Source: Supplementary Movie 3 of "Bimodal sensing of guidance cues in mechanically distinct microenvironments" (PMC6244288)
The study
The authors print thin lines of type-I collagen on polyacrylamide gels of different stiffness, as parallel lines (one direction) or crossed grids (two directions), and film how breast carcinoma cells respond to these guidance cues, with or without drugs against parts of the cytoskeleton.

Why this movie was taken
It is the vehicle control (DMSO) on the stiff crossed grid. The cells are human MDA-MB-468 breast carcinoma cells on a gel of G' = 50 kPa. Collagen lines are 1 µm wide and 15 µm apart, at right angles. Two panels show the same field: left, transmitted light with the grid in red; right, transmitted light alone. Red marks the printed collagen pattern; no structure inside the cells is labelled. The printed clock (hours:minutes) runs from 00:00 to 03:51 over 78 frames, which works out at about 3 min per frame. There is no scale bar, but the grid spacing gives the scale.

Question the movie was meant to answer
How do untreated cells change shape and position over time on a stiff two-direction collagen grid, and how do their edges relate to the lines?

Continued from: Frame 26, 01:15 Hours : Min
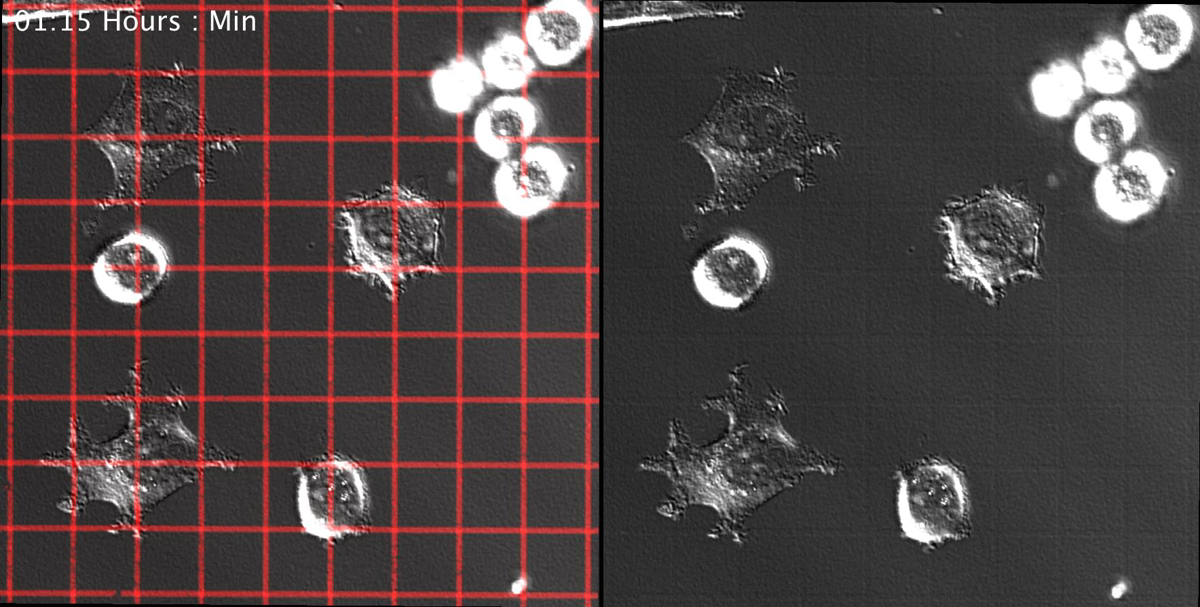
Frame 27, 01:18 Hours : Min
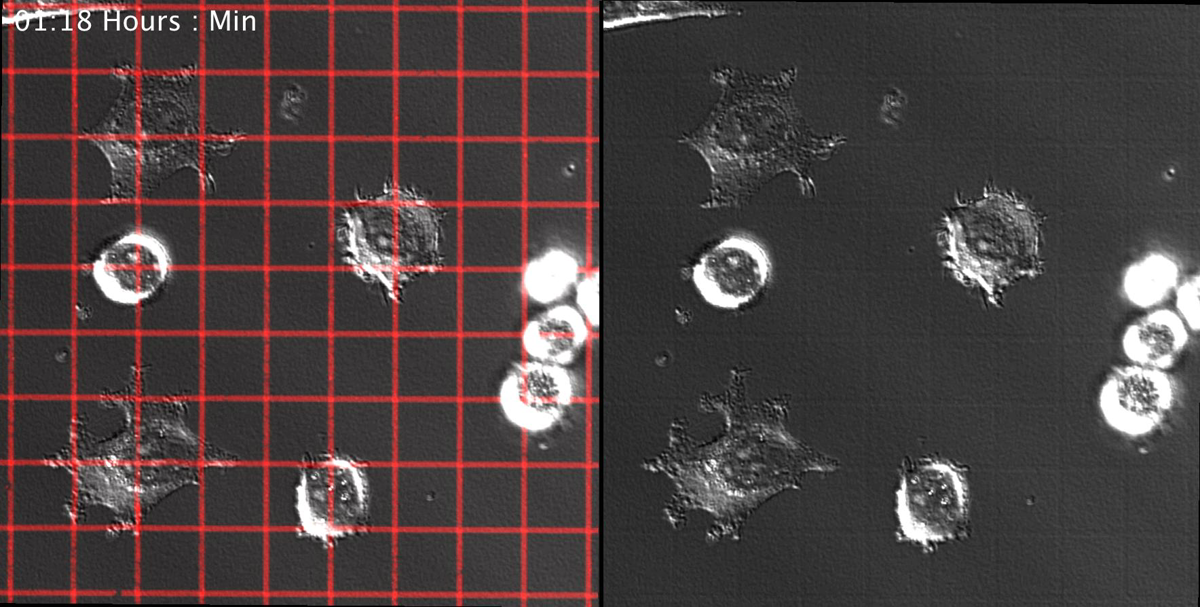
The lower left cell now fills bare gel between anchors it laid earlier. The square between its left and lower arms, about two thirds covered at 01:06, is about nine tenths covered by 01:18, as the edge there moves outward between its lower left corner and the lower arm. Contacts on both sides probably support a sheet that adheres little to the gel itself.

The uppermost cell reorganises an end that has lain broad along one horizontal line since about 00:39. That end sharpens into two tufted corners roughly 20 µm apart, one near the next vertical line and the other just past the cell's own, with a nearly straight edge between them. Protrusion and adhesion have probably become concentrated at the corners. Its right and lower ends keep their positions with only small changes at the tips.

The formerly angular cell blurs at its upper right, and short spikes and small loops, perhaps blebs, line its left side. Its lower right corner and the newer corner on the vertical line both persist, so those two contacts outlast the fringe.

The lower right and middle-left cells hardly change. The cluster moves roughly 50 µm, confirming that it is still adrift.

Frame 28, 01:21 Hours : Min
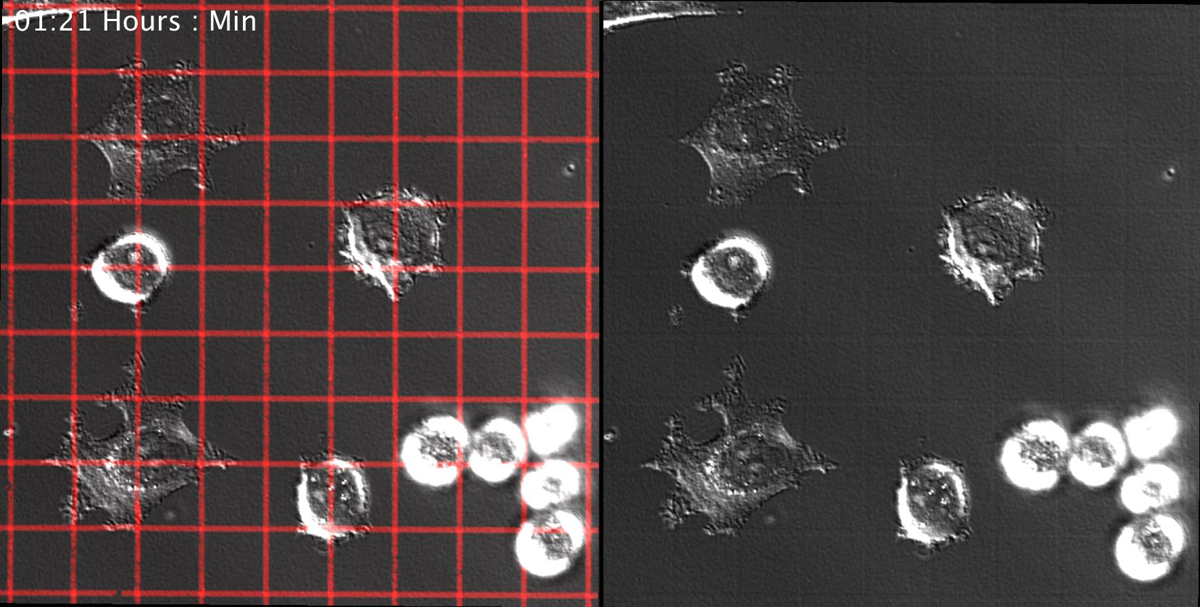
The gripped cells remodel their contacts without giving up ground. The uppermost cell's two top corners turn lobed, and the left one shifts inward by only 1-2 µm, so the hold along its top horizontal line largely lasts. Its other ends stay near their lines.

The lower left cell's upper arm advances about 2 µm along its vertical line, while the edge beside it curves into a deeper, rounder arc over bare gel. The square below its left arm is now almost covered. One edge thus draws inward while another fills outward in the same cell, so protrusion on collagen and contraction between anchors are probably acting together.

The formerly angular cell keeps its lower right corner, and the edge from there to its persistent lower corner sags further inward, as expected between two contacts that hold. The lower right cell looks slightly squarer, its ragged corners near two neighbouring horizontal lines, which may be early anchorage, though its sides remain steep.

The five-cell cluster pivots and shifts 25-45 µm while staying joined, with one member out of focus, as expected for cells stuck to each other but not to collagen.

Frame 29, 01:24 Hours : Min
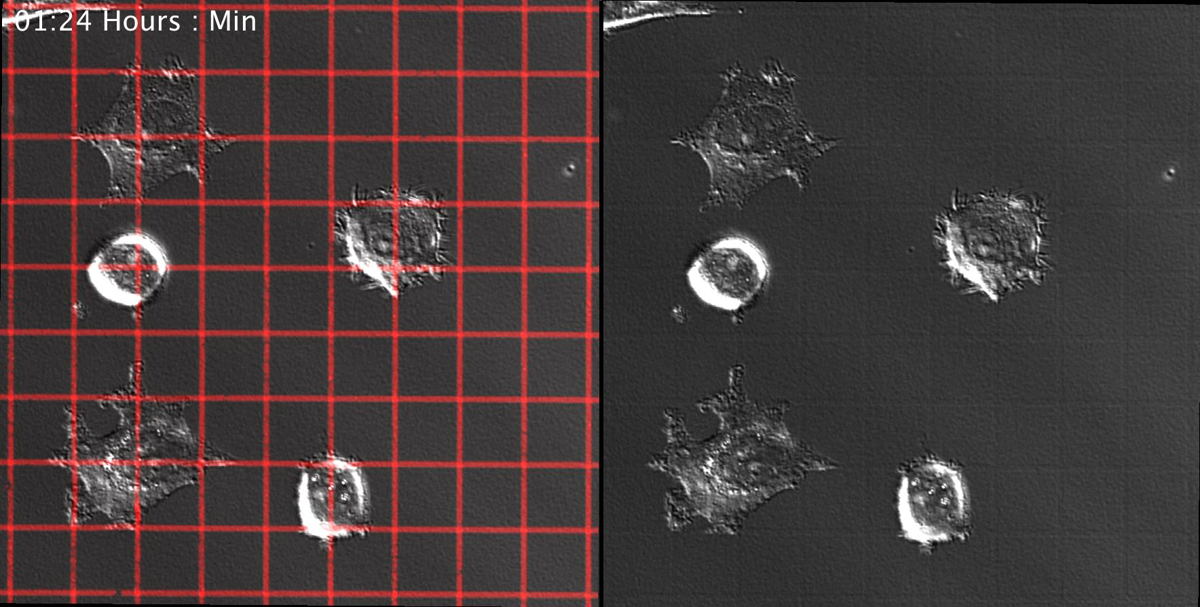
The gripped cells keep exchanging small contacts on the collagen, while the five-cell cluster leaves the field within 3 minutes, so it never anchored.

The formerly angular cell changes most. Fine straight spikes now bristle from much of its margin, and the inward sag beside its lower corner fills out to a straighter edge. The spikes could be filopodia, pushed out by bundled actin to probe, or retraction fibres left as the edge draws back; the body hardly shrinks, so a mixture is possible. The lower corner still holds its vertical line.

The uppermost cell regains about 2 µm at its left tip along the horizontal line, while its right tip tapers back about 2 µm and its upper left corner shrinks. The lower left cell's upper arm loses most of its recent advance, but its left corners stand out more, lying about 30 µm or two grid spacings apart along one vertical line, and the square below its left arm is nearly full. Both stay flat and star-shaped, so overall anchorage survives this turnover.

The lower right cell extends a small tuft down its vertical line, while the middle-left cell stays round.

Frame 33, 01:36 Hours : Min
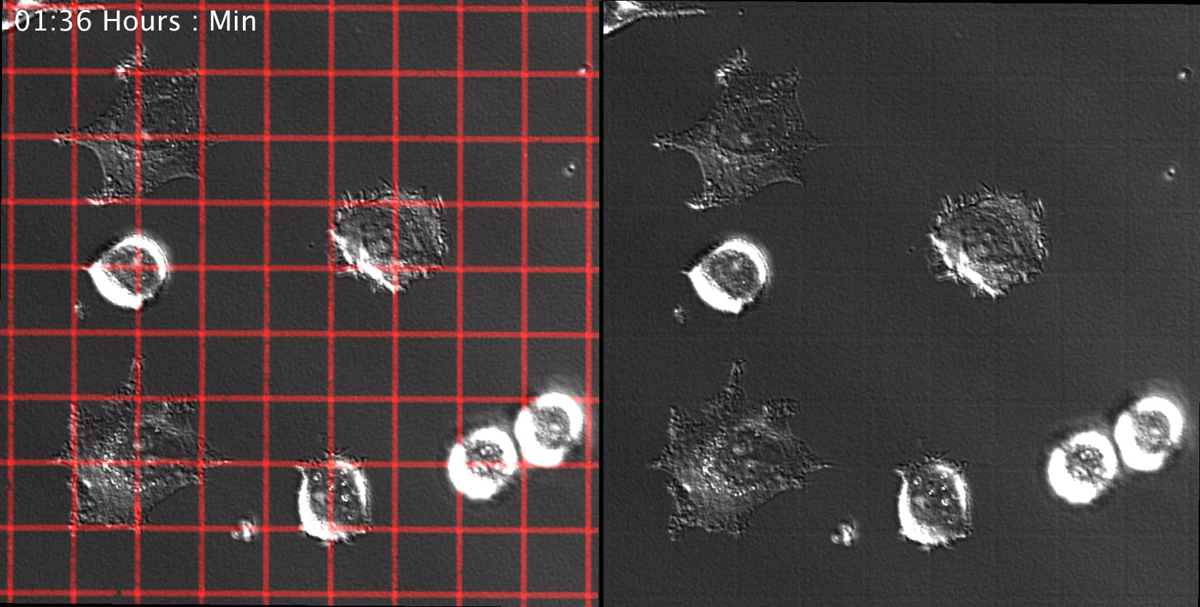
The gripped cells are consolidating onto the collagen, and the slowest cell now appears to be starting. From about 01:27 the middle-left cell holds two small points, one on the horizontal and one on the vertical line through its crossing, and both are still there at 01:36. Its body stays steep, but these are its first lasting guided protrusions, probably held by new integrin contacts.

The lower left cell fills the bay between its upper arm and left corners, mostly by 01:33, so the sheet now spans bare gel from line to line. Anchors on both sides probably support this advance, so inward curving between arms is not a fixed endpoint.

The uppermost cell shifts its grip leftward: its left tip gains about 4-5 µm, while its right arm thins to a faint thread and the edge there lines up with a vertical line. A new ragged top arm follows another.

The formerly angular cell keeps its lower corner and spikes. The lower right cell sharpens an upper left corner on a horizontal line. A new pair moves about 80 µm in 3 minutes, clearly adrift.

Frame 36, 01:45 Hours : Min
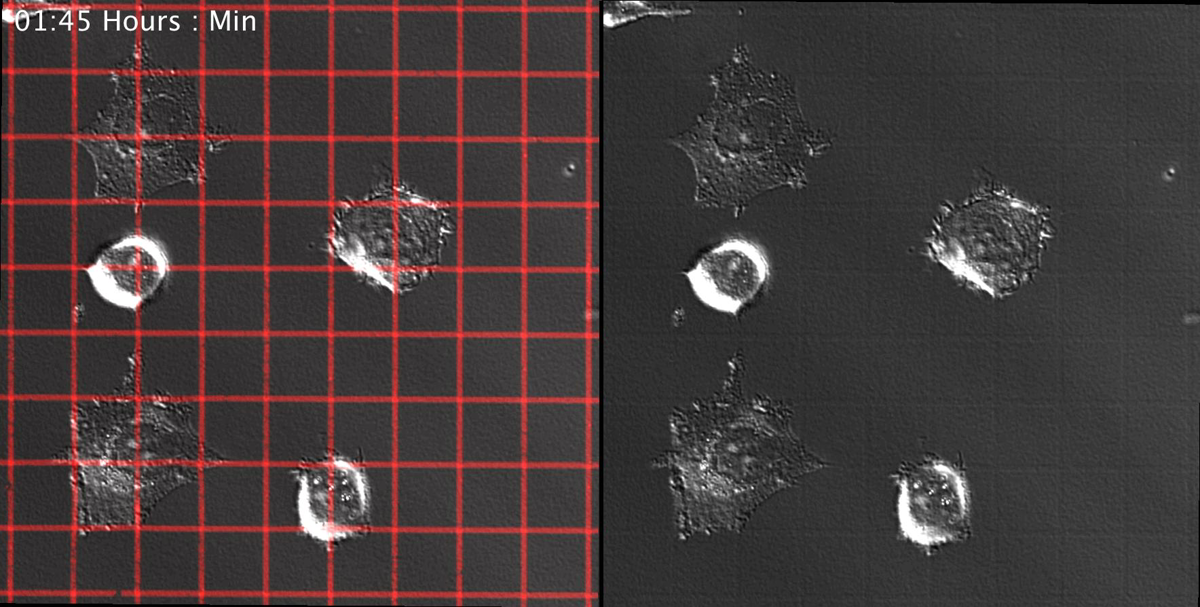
The spread cells are reshaping between collagen lines more than enlarging. The uppermost cell reverses its leftward shift: its left tip withdraws about 2 µm by 01:39 and about 5 µm by 01:45, back to the next vertical line, and the deep bay below it becomes shallower. Its top arm runs up its vertical line until 01:42, then shortens by about 3 µm. By 01:45 a ragged tuft projects right along the same horizontal line, where only a thread had remained, so the grip shift I described did not last. That thread may have kept a path for renewed protrusion, though the collagen line alone could also guide it.

The lower left cell straightens its left side along one vertical line for almost two grid spacings, probably through many contacts along the collagen. Its upper right lobe retracts, leaving a straighter edge running to the right tip.

The formerly angular cell loses some spikes and pulls its lower left edge straight to its persistent lower corner, as expected if tension is rising there.

The middle-left cell keeps its two points without flattening, so small contacts on both lines have not yet triggered spreading. The lower right cell remodels only its fringe. The drifting pair is gone by 01:39, never having anchored.

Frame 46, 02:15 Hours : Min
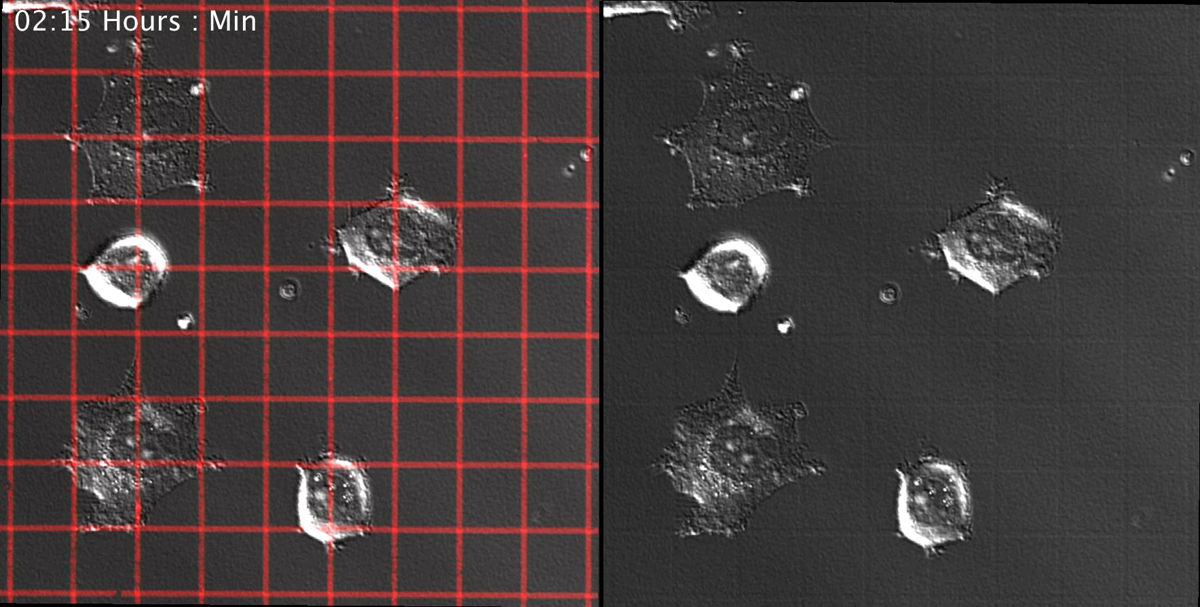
The two spread cells are rebuilding corners where collagen lines cross, then tightening the edges between them. The uppermost cell first pushes a ragged tuft along its right-hand line and a lobe to the upper right crossing. From about 02:06 the tuft tapers, and by 02:15 inward-curving edges run between several points in a many-armed star. The lower left cell likewise regrows its retracted upper right lobe, reaching a crossing from about 02:06, while its upper arm narrows. Protrusion probably makes new integrin contacts first, and cortical contraction then loads them. Its straight left side is notched from about 02:09, the notch deepening to 02:15, so that hold is partly slipping.

The formerly angular cell blunts its lower corner and turns blebby around 01:54, so that contact was less persistent than I claimed. It then recovers a corner on the same vertical line and straightens its edges. A ragged front pushes from its right side to the next vertical line around 02:03-02:06 and then smooths. By 02:15 a tuft grows at the top on its own vertical line, perhaps renewed anchorage.

The middle-left cell keeps its points without flattening, and the lower right cell stays steep-sided.

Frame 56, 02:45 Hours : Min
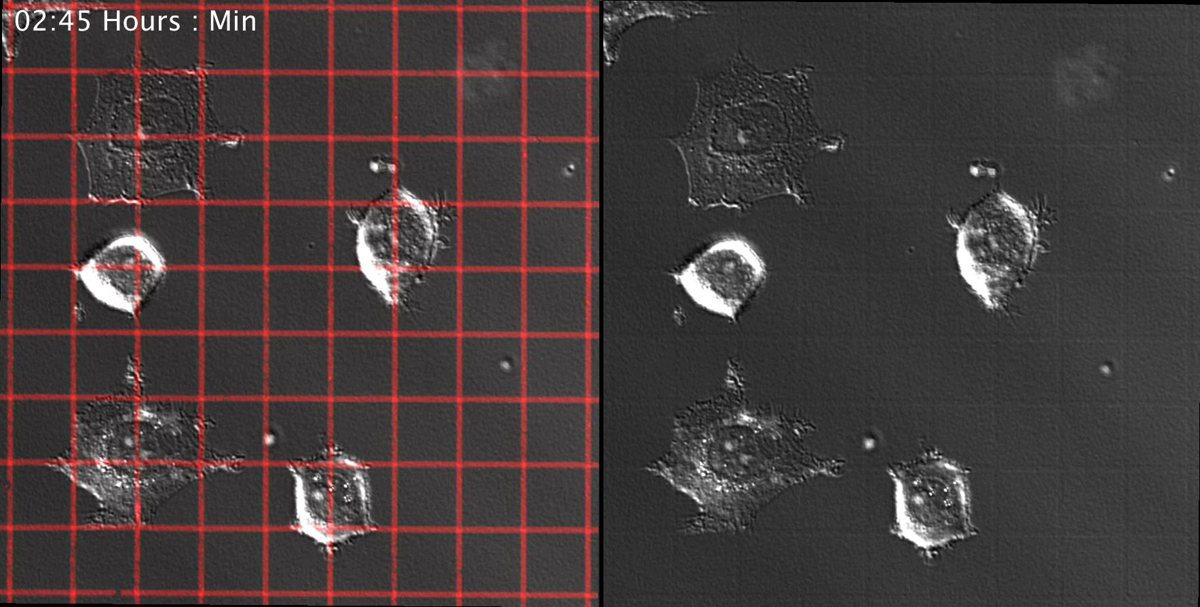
The formerly angular cell shifts from many-sided spreading to alignment along a single collagen line. At 02:24 it still has side corners and ragged tufts, and a tuft below carries its lower end further down the vertical line by 02:27. At 02:30 one upper left corner remains, joined to that lower end by a straight thick edge. By 02:36 the corner has pulled in, leaving a spindle with both ends on one vertical line, roughly 29 µm long and 18 µm wide. This supports the renewed anchorage I suspected at its top. Side contacts probably failed under contractile load while the two end contacts held. Its thick rim and new side spikes at 02:45 show narrowing without further flattening.

The middle-left cell strengthens its lower contact: a tuft there, around 02:24-02:30, sharpens into a clearer point on the vertical line, so it holds both directions, though its sides stay steep. The lower right cell turns polygonal, with corners near neighbouring lines.

The lower left cell loses more of its straight left side, which bows into a bay by about 02:21, so that hold did slip, while its left and right arms lengthen by about 2 and 4 µm. The uppermost cell regrows its right arm as its left tip withdraws.

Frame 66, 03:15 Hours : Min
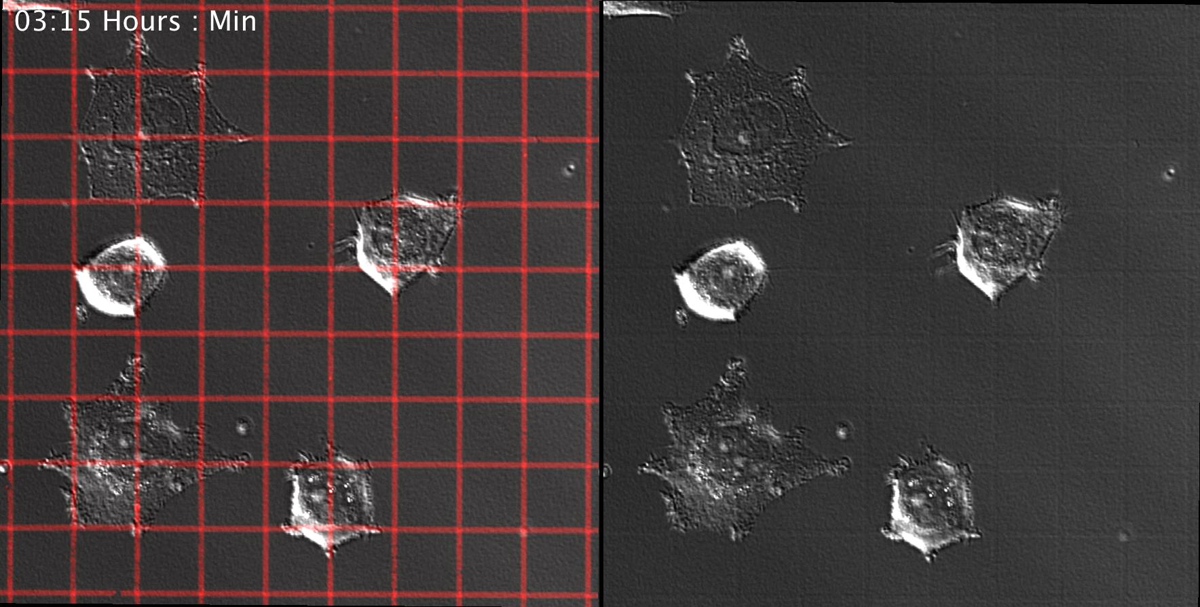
The formerly angular cell abandons its single-line alignment, so that was a passing state rather than a settled choice of direction. By 02:51 a corner forms at its upper left on a horizontal line; from 03:00 to 03:09 a ragged tuft pushes right along that same line to about the next crossing. By 03:15 the left corner has given way, leaving thin spikes, probably retraction fibres. A nearly straight upper edge now runs to the right corner while the lower tip holds its vertical line, and the right rim thins. New contacts on the crossing line probably let cortical tension act in both directions.

The lower left cell refills the bay on its lower left, almost completely by 02:57, and regains a straight left side along the same vertical line it had slipped from. Meanwhile its upper right lobe withdraws, so it gains one corner and loses another. The uppermost cell gains a lasting top arm and tightens its star shape; its left tip extends, then withdraws.

The lower right cell's lower corners spread apart by about 3 µm along a horizontal line, strengthening its hold. The middle-left cell stays steep, its lower point blunting.

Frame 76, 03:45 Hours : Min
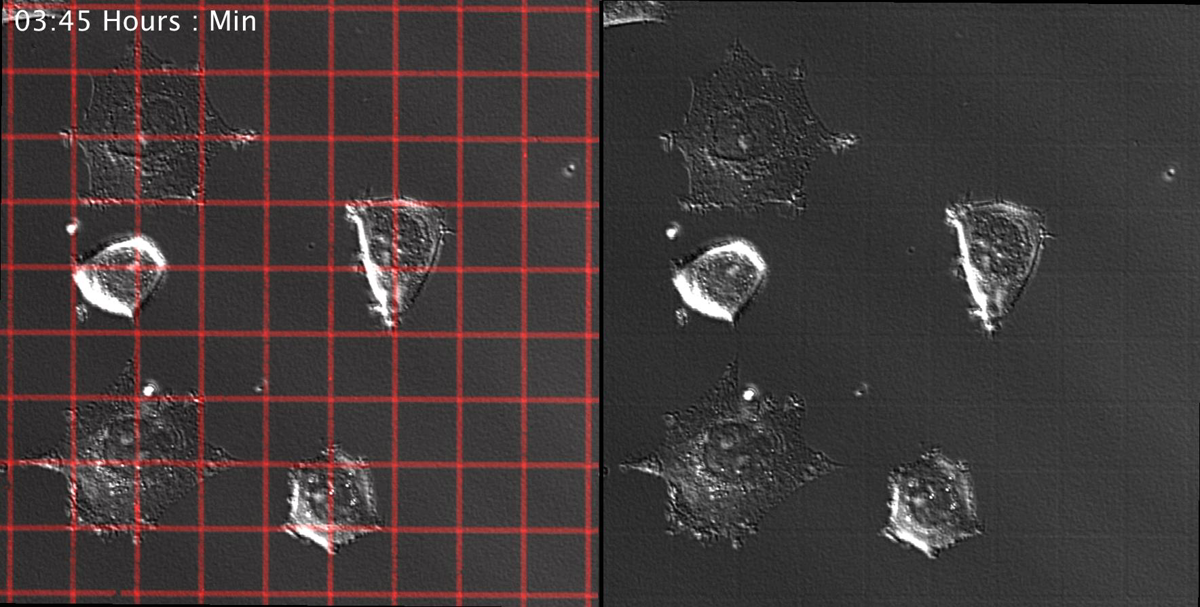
The formerly angular cell rebuilds itself around a long axis between two collagen contacts. From 03:21 to 03:24 it pushes a ragged tuft down its vertical line to about the next crossing. The tuft tapers, then the body follows, leaving the lower end about 7 µm further along by 03:45. Meanwhile its upper left corner re-forms at the horizontal line, so the loss I noted was temporary, and its right corner retracts into a rounded edge. A straight, thick left edge now spans bare gel from that corner to the lower tip, probably a contractile actin cable loaded between two firm contacts, though actin is not labelled.

The lower left cell regrows its lost upper right lobe back to its crossing, and its left arm advances about 4 µm while its upper arm narrows to a point. The uppermost cell's right tip withdraws and returns along the same line, and its left tip advances again along its own, so spread cells seem to revisit established paths. The middle-left and lower right cells barely change.

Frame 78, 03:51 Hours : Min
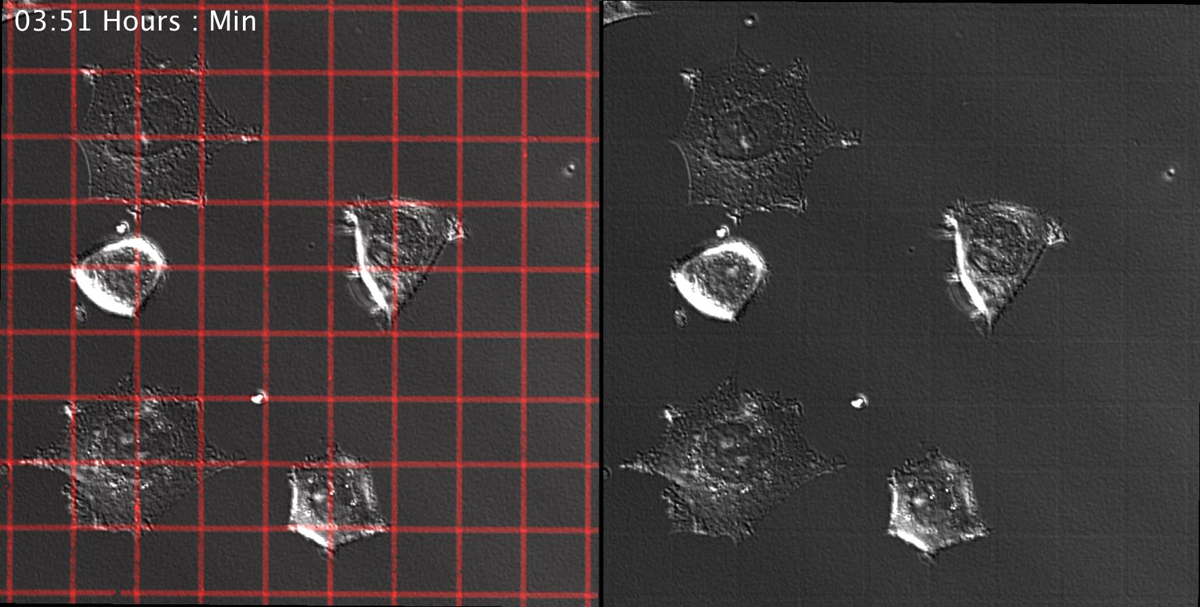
The spread cells are still exchanging corners as the movie ends, so none has settled into a final shape. The formerly angular cell regains its right corner within the last 3 minutes: a ragged tuft reaches the next vertical line, and the lower right edge straightens from there to the lower tip. New contacts there are probably already under cortical tension. Its thick left edge is no longer straight: it bends outward near side spikes on a horizontal line, while a faint curved fringe, perhaps a thin lamella or bleb, appears below. The taut cable I proposed was therefore temporary, or an intermediate contact now divides its load.

The uppermost cell loses about 3 µm at its left tip but builds a corner near the upper left crossing. The lower left cell makes a similar trade: its upper arm shortens by about 4 µm while an upper left corner emerges near a crossing, and its left arm holds its reach.

The middle-left and lower right cells barely change; after almost four hours the middle-left cell remains steep-sided, so collagen contact alone has not ensured spreading.

